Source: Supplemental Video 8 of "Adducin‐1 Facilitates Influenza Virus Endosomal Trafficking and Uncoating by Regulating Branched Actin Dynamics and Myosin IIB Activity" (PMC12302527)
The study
The authors knock out ADD1, an actin-capping protein, in cultured PK-15 pig kidney cells and use live imaging of labelled virus, among other assays, to study the early stages of influenza A virus infection.

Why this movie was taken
It looks at virus in relation to the microtubule system. Tubulin is stained with TubGreen (green); virus particles carry quantum dots emitting at 605 nm (red). Cells were infected at MOI 50 and imaged by confocal microscopy from 1.5 h after infection. Two panels: wild-type (WT) on top, ADD1 knockout (ADD1-KO) below. White arrows are drawn on by the authors, probably to point out a followed virus particle (not stated for this movie). Stated acquisition is 15 frames, 5 s apart, over 75 s; the file has more frames than that, so some are probably repeated or interpolated. The printed clock runs from 00:00:00 to 00:01:13. No scale bar is visible in the frames seen.

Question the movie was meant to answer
How do virus particles move relative to microtubules in each cell type, and does their movement differ between WT and ADD1-KO cells?

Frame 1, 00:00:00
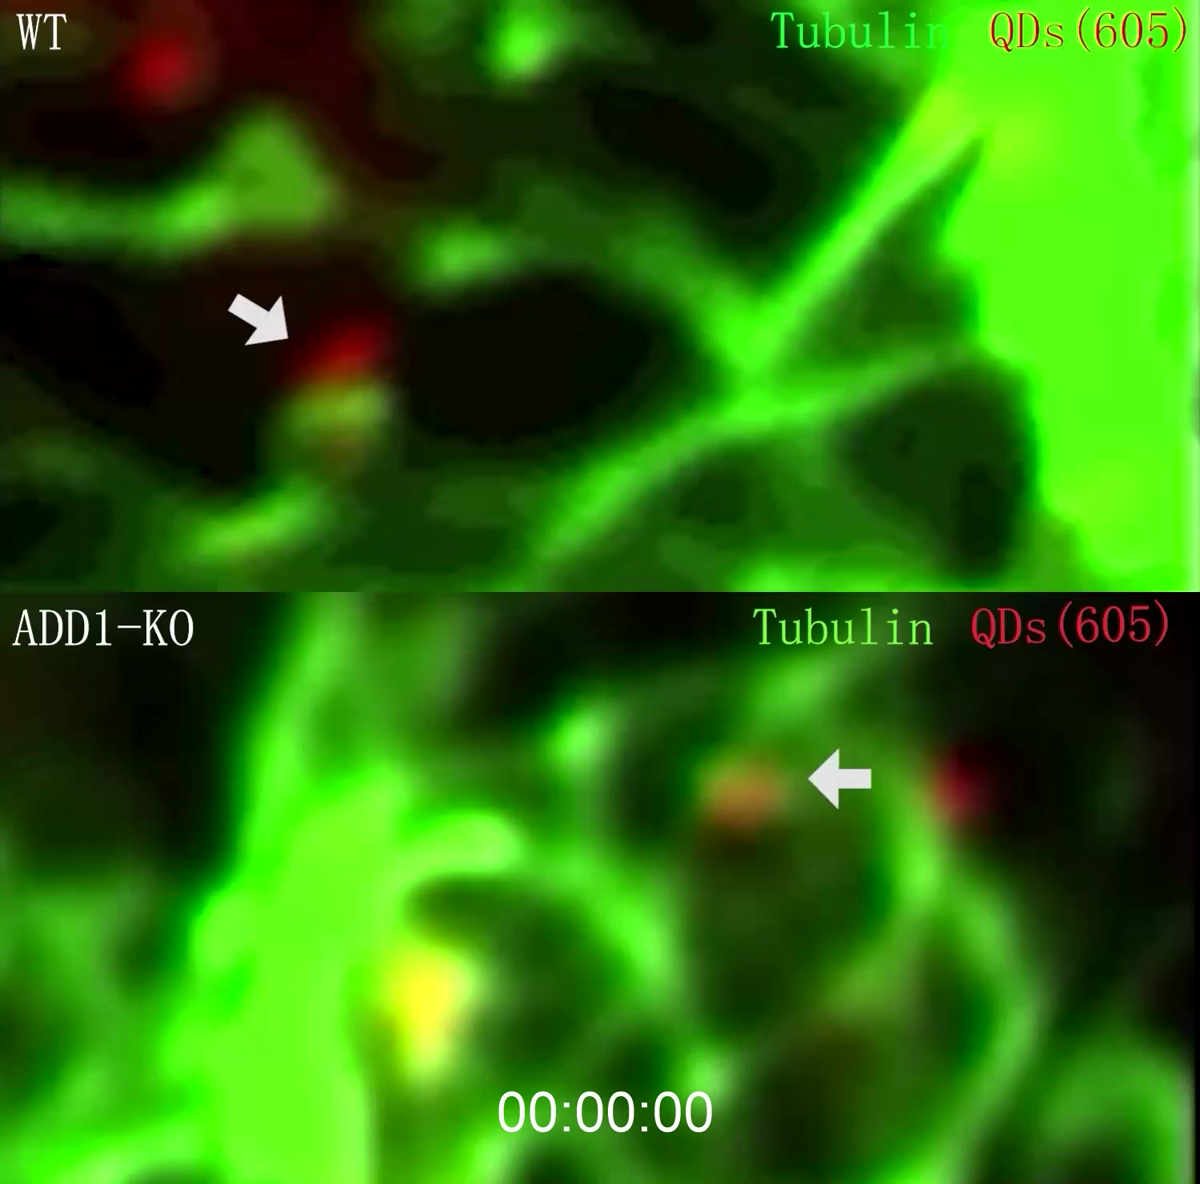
Influenza A virus needs the host cell's transport system to carry it from the surface toward the nucleus, where it replicates. In other cells, endocytosed virions first cross the actin-rich cortex, then dynein carries their endosomes along microtubules toward the cell centre, where acidification triggers fusion. ADD1 caps actin filament ends and helps join actin to the spectrin membrane skeleton, so its loss could change how virus gets through the cortex and onto microtubules. The movie tests this last step by following quantum-dot-labelled virus against TubGreen-stained tubulin.

At the start, both PK-15 cells have microtubule bundles running into a densely stained region, probably the crowded network nearer the cell centre, though no nucleus or centrosome is marked. In the WT cell, the arrowed virus touches the end of a short tubulin segment well away from that region, and another particle lies in a tubulin-poor gap. In the ADD1-KO cell, the arrowed virus overlaps weak tubulin signal between thicker bundles, a second sits against a bundle, and a third overlaps tubulin beside the dense region. Virus is therefore close to microtubules in both cells, but overlap at this resolution cannot prove motor attachment, nor show whether a particle is inside an endosome. Only directed movement along a track would suggest transport.

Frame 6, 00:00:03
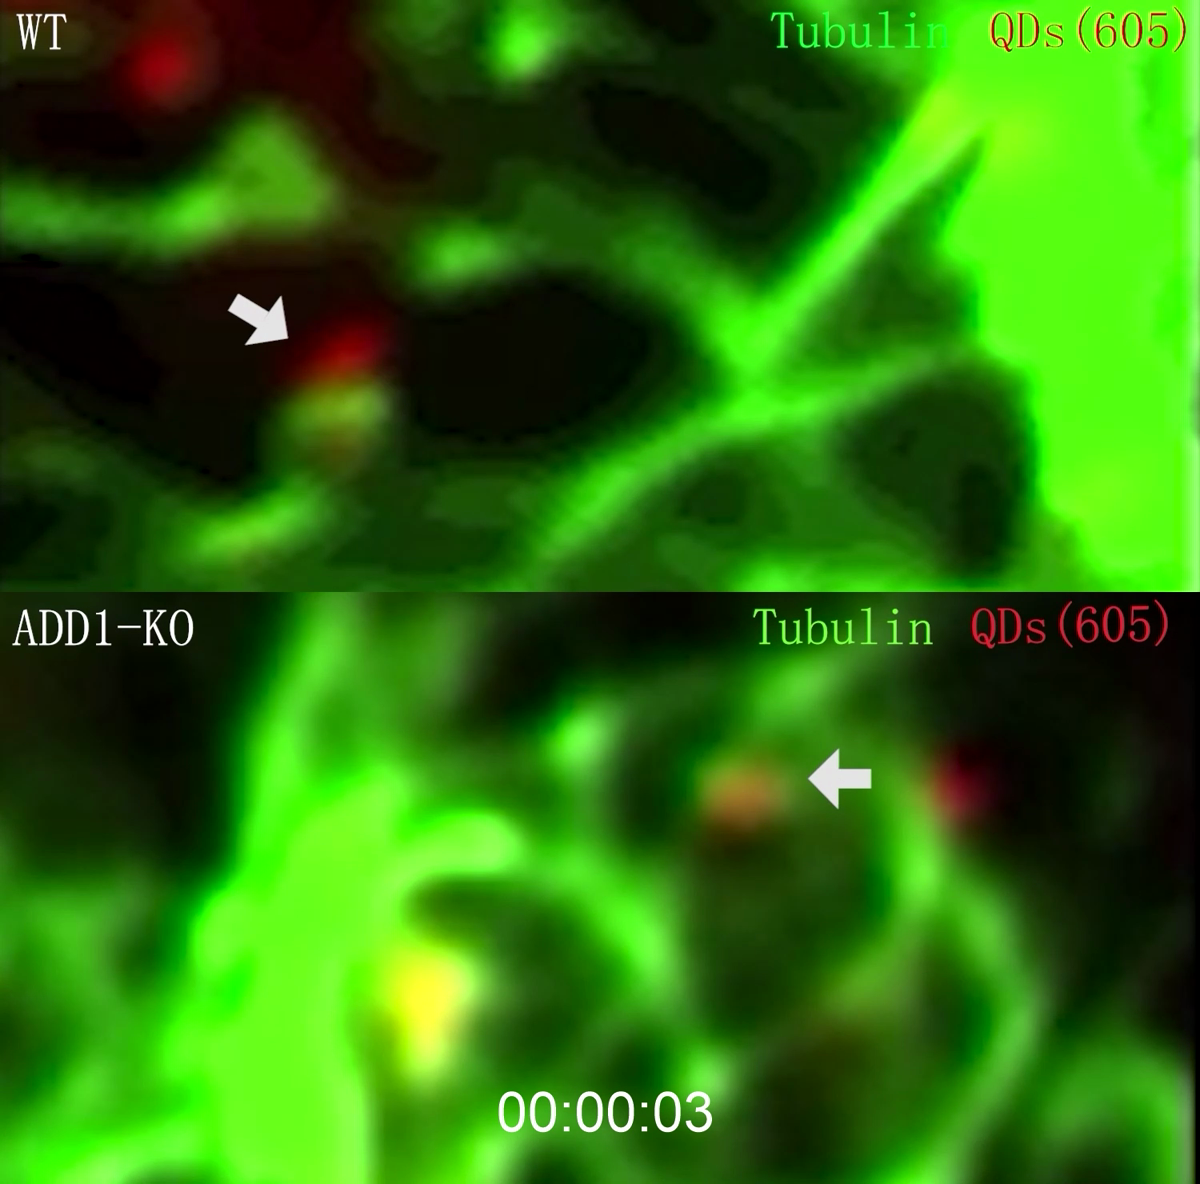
No virus particle in either cell visibly moves along a microtubule over these three seconds. In the WT cell, the arrowed virus stays at the end of its short tubulin segment; in the ADD1-KO cell, the arrowed virus keeps its place between the thicker bundles, and the microtubules hold the same layout in both. This cannot be read as a pause in transport, because images were taken 5 s apart, so the file is probably still showing the first one. In other cells, dynein-driven endosomes can cover a micrometre or more in a few seconds, but a run that fast would appear here only as a jump at the next true time point. The stillness therefore says nothing yet about whether losing ADD1 changes virus movement.

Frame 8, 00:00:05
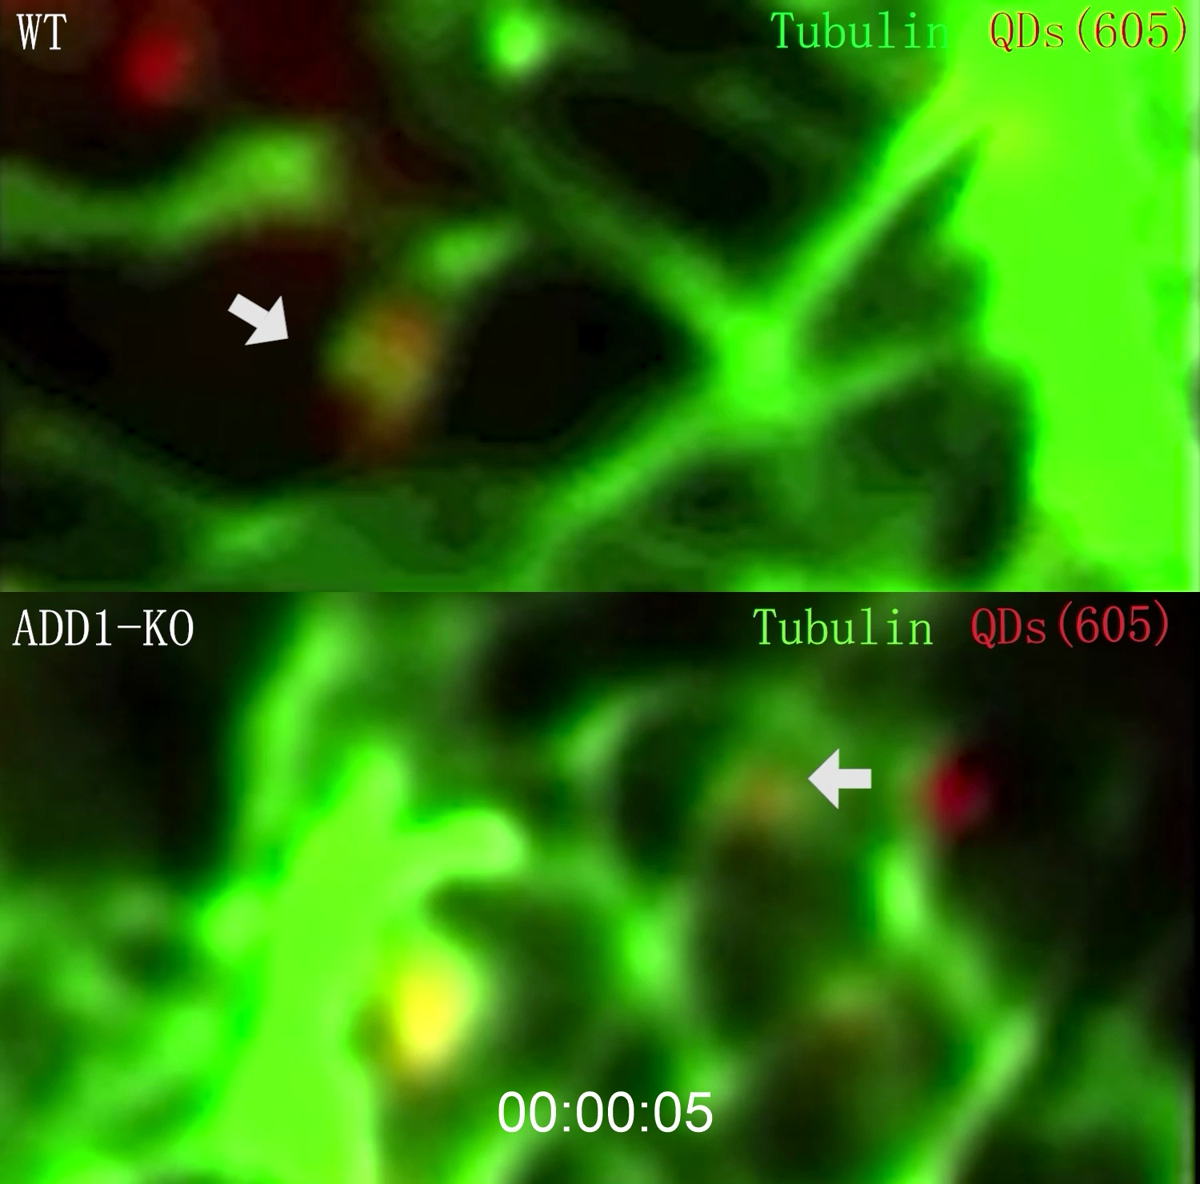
The second true time point arrives at 5 s, confirming that the earlier stillness was a repeated image. In the WT cell, the arrowed virus has shifted a short way toward the dense tubulin region and now overlaps tubulin continuous with the next short segment. The tubulin beside it changed position too, and its link to the segment on the far side has faded. The virus may therefore have stepped along a track, or a bending microtubule may have carried it; one displacement cannot separate these. The other WT particle stays in its tubulin-poor gap, so the whole field did not drift.

In the ADD1-KO cell, the arrowed virus barely moves but dims sharply, probably through loss of focus or quantum-dot blinking. Its two neighbours hold their places while nearby microtubules rearrange. Microtubules are thus dynamic in both cells, and a single interval cannot show an ADD1 effect.

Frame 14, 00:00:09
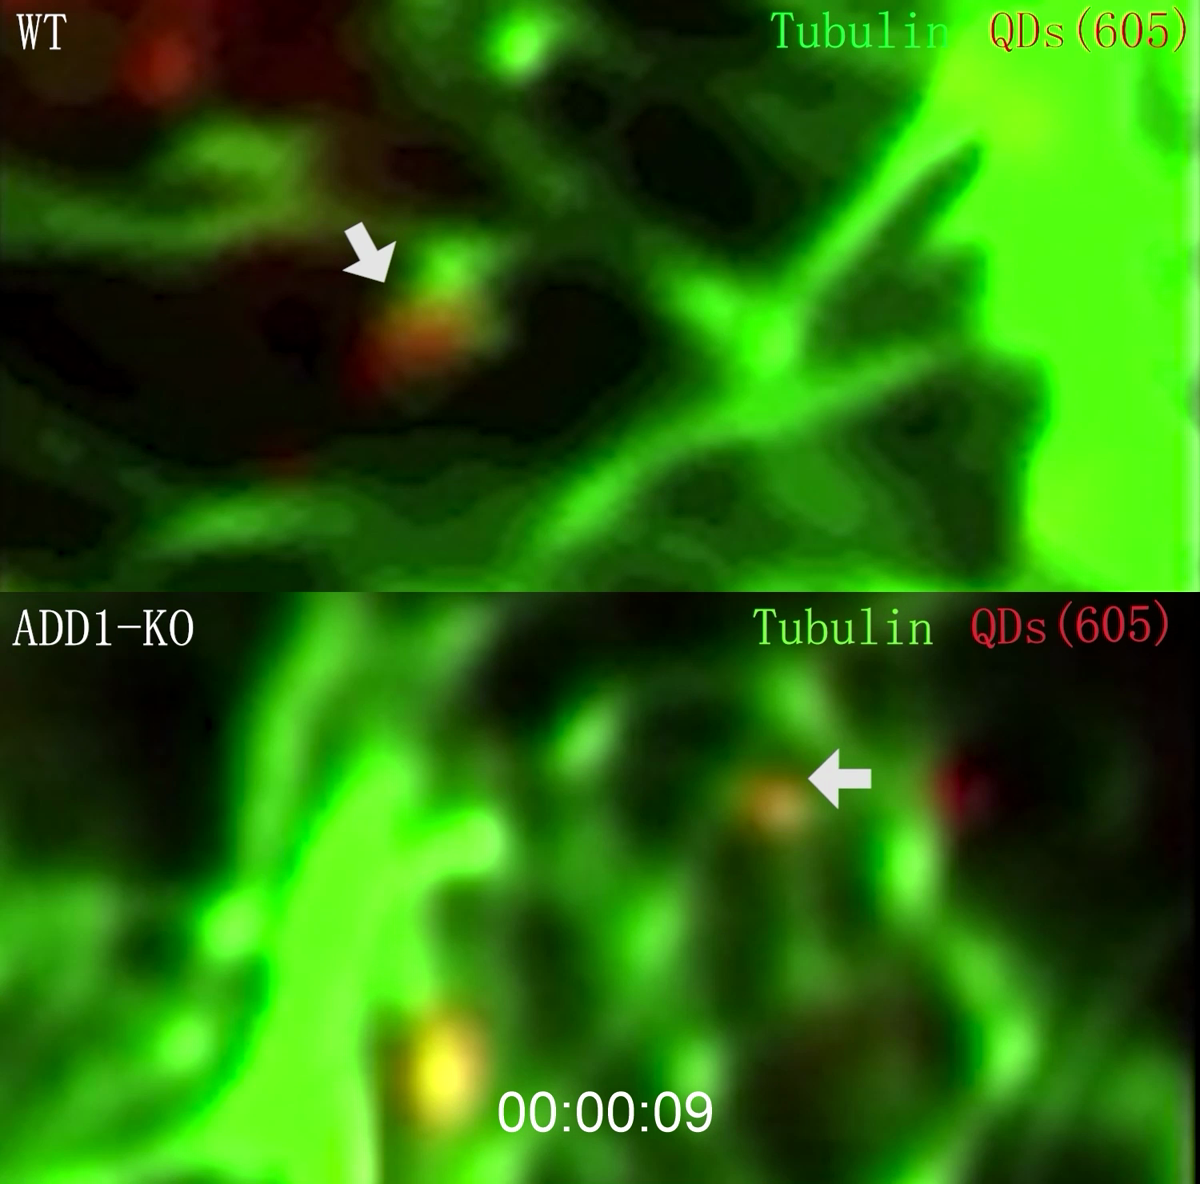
Virus beside the microtubules shifts again in both cells at the third time point, so limited movement is possible with or without ADD1. In the WT cell, the arrowed virus moves only slightly toward the dense tubulin region and now abuts the bright end of the next short segment. The tubulin that overlapped it has also changed shape, so a motor step and a moving microtubule both remain possible.

In the ADD1-KO cell, the arrowed virus brightens again almost in place, which fits refocusing or quantum-dot blinking rather than loss of the particle. The clearer displacement belongs to the unarrowed virus beside the dense bundle. It slides along the bundle's edge while the other two particles stay nearly still, so whole-field drift does not explain it. That path suggests microtubule-guided transport, probably by a motor, but with no cell centre marked its direction cannot be assigned to dynein or kinesin.

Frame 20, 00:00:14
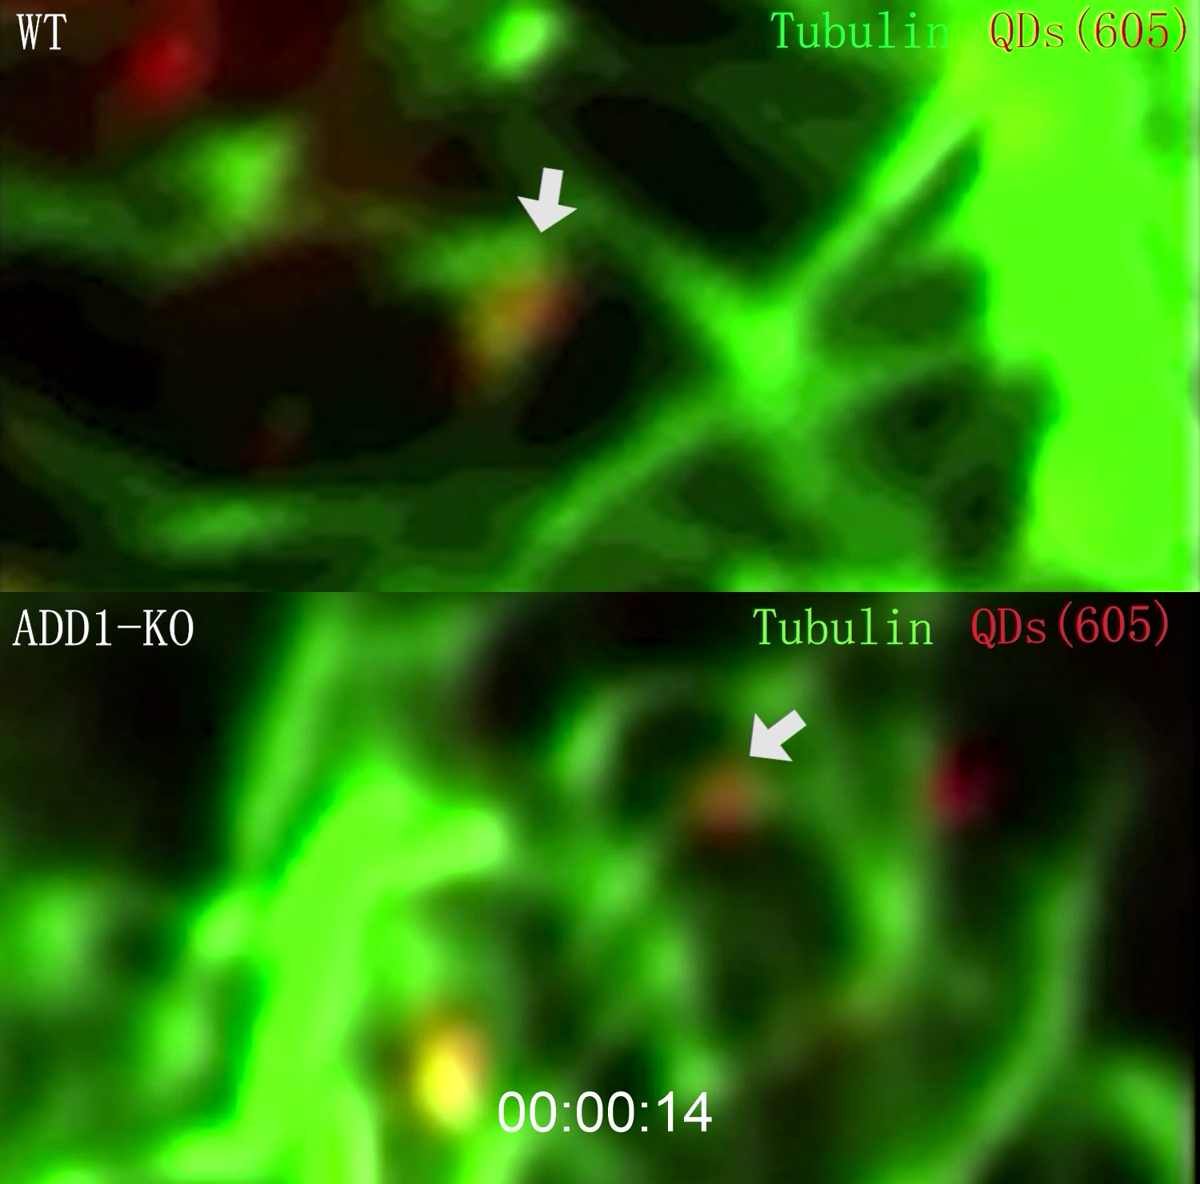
In the WT cell, directed transport now looks more likely, because the arrowed virus takes its largest step so far and, for the third interval running, heads toward the dense tubulin region. The other WT particles and the nearby microtubule junction stay put, so the step is local. A motor, perhaps dynein, is probably pulling the virus, but the tubulin it overlaps has also stretched and shifted the same way, so a moving microtubule could still be carrying it.

In the ADD1-KO cell, the arrowed virus makes its first clear move, a shorter sideways shift toward the dense bundle. The microtubules around it rearrange strongly, leaving it at the rim of a tubulin-poor gap, so it may have been displaced with the network. The virus that slid along the dense bundle earlier now barely moves, so its apparent run was not sustained. Loss of ADD1 does not abolish virus movement, but with one followed particle per cell and no scale bar, the speeds cannot be compared.

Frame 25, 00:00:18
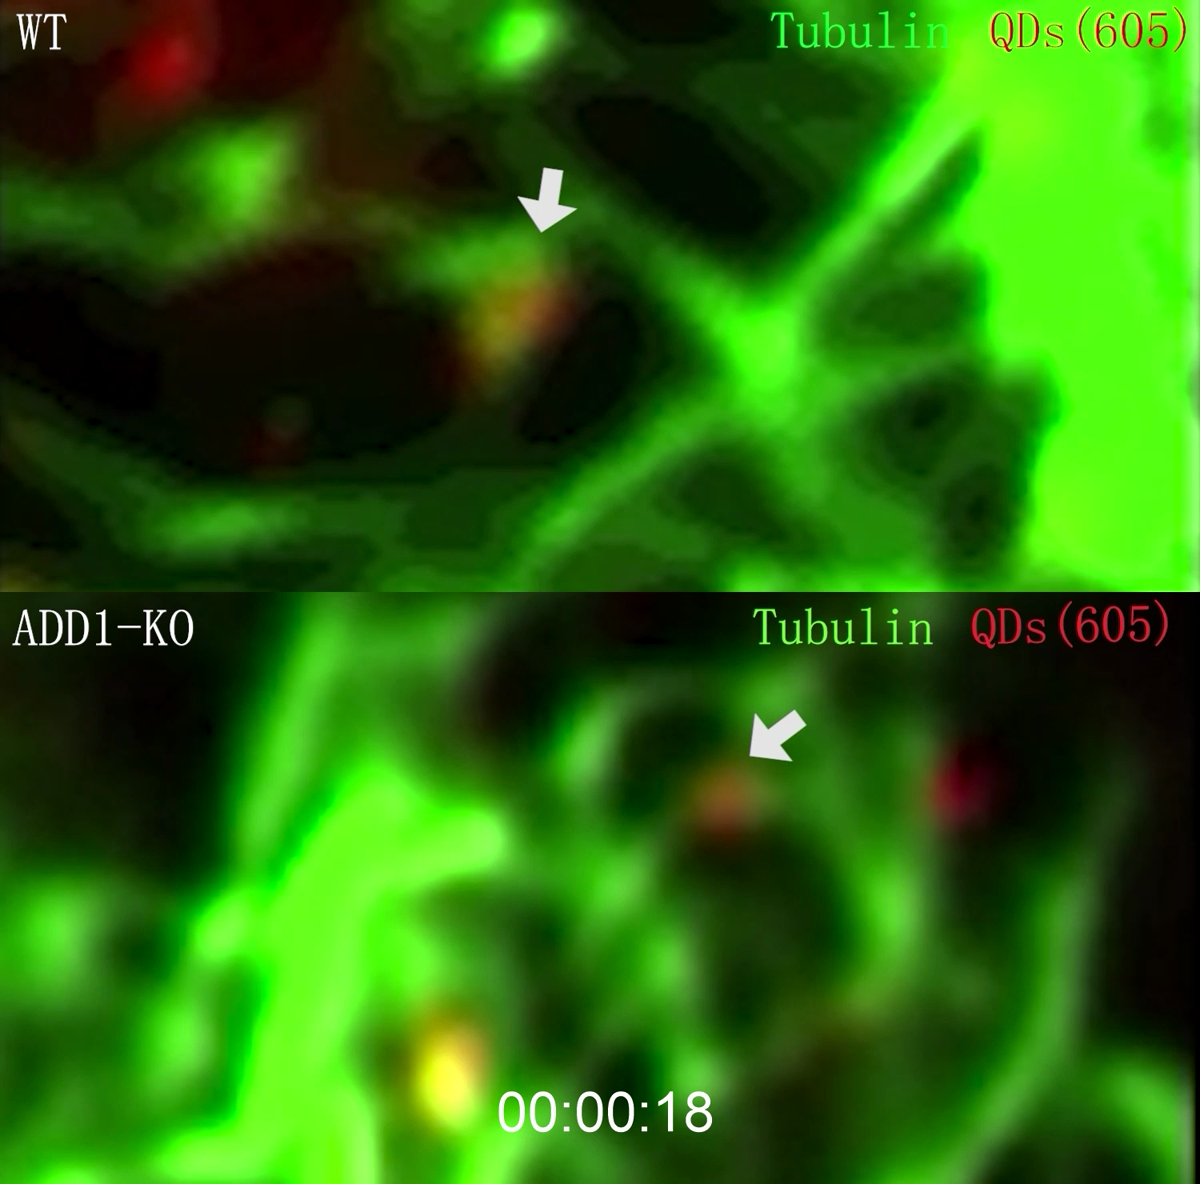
Neither cell shows virus movement over these four seconds: the arrowed WT virus still overlaps the same tubulin, the arrowed ADD1-KO virus still sits at the rim of its tubulin-poor gap, and their neighbours hold too. The microtubules, which rearranged at each earlier true time point, are also unchanged in both cells, so this is almost certainly the image from 14 s repeated rather than transport stalling. The WT virus's approach to the dense tubulin region is therefore neither extended nor reversed, and motor pulling and carriage by a moving microtubule both remain open. The ADD1-KO stillness likewise cannot be taken as trapping caused by losing ADD1.

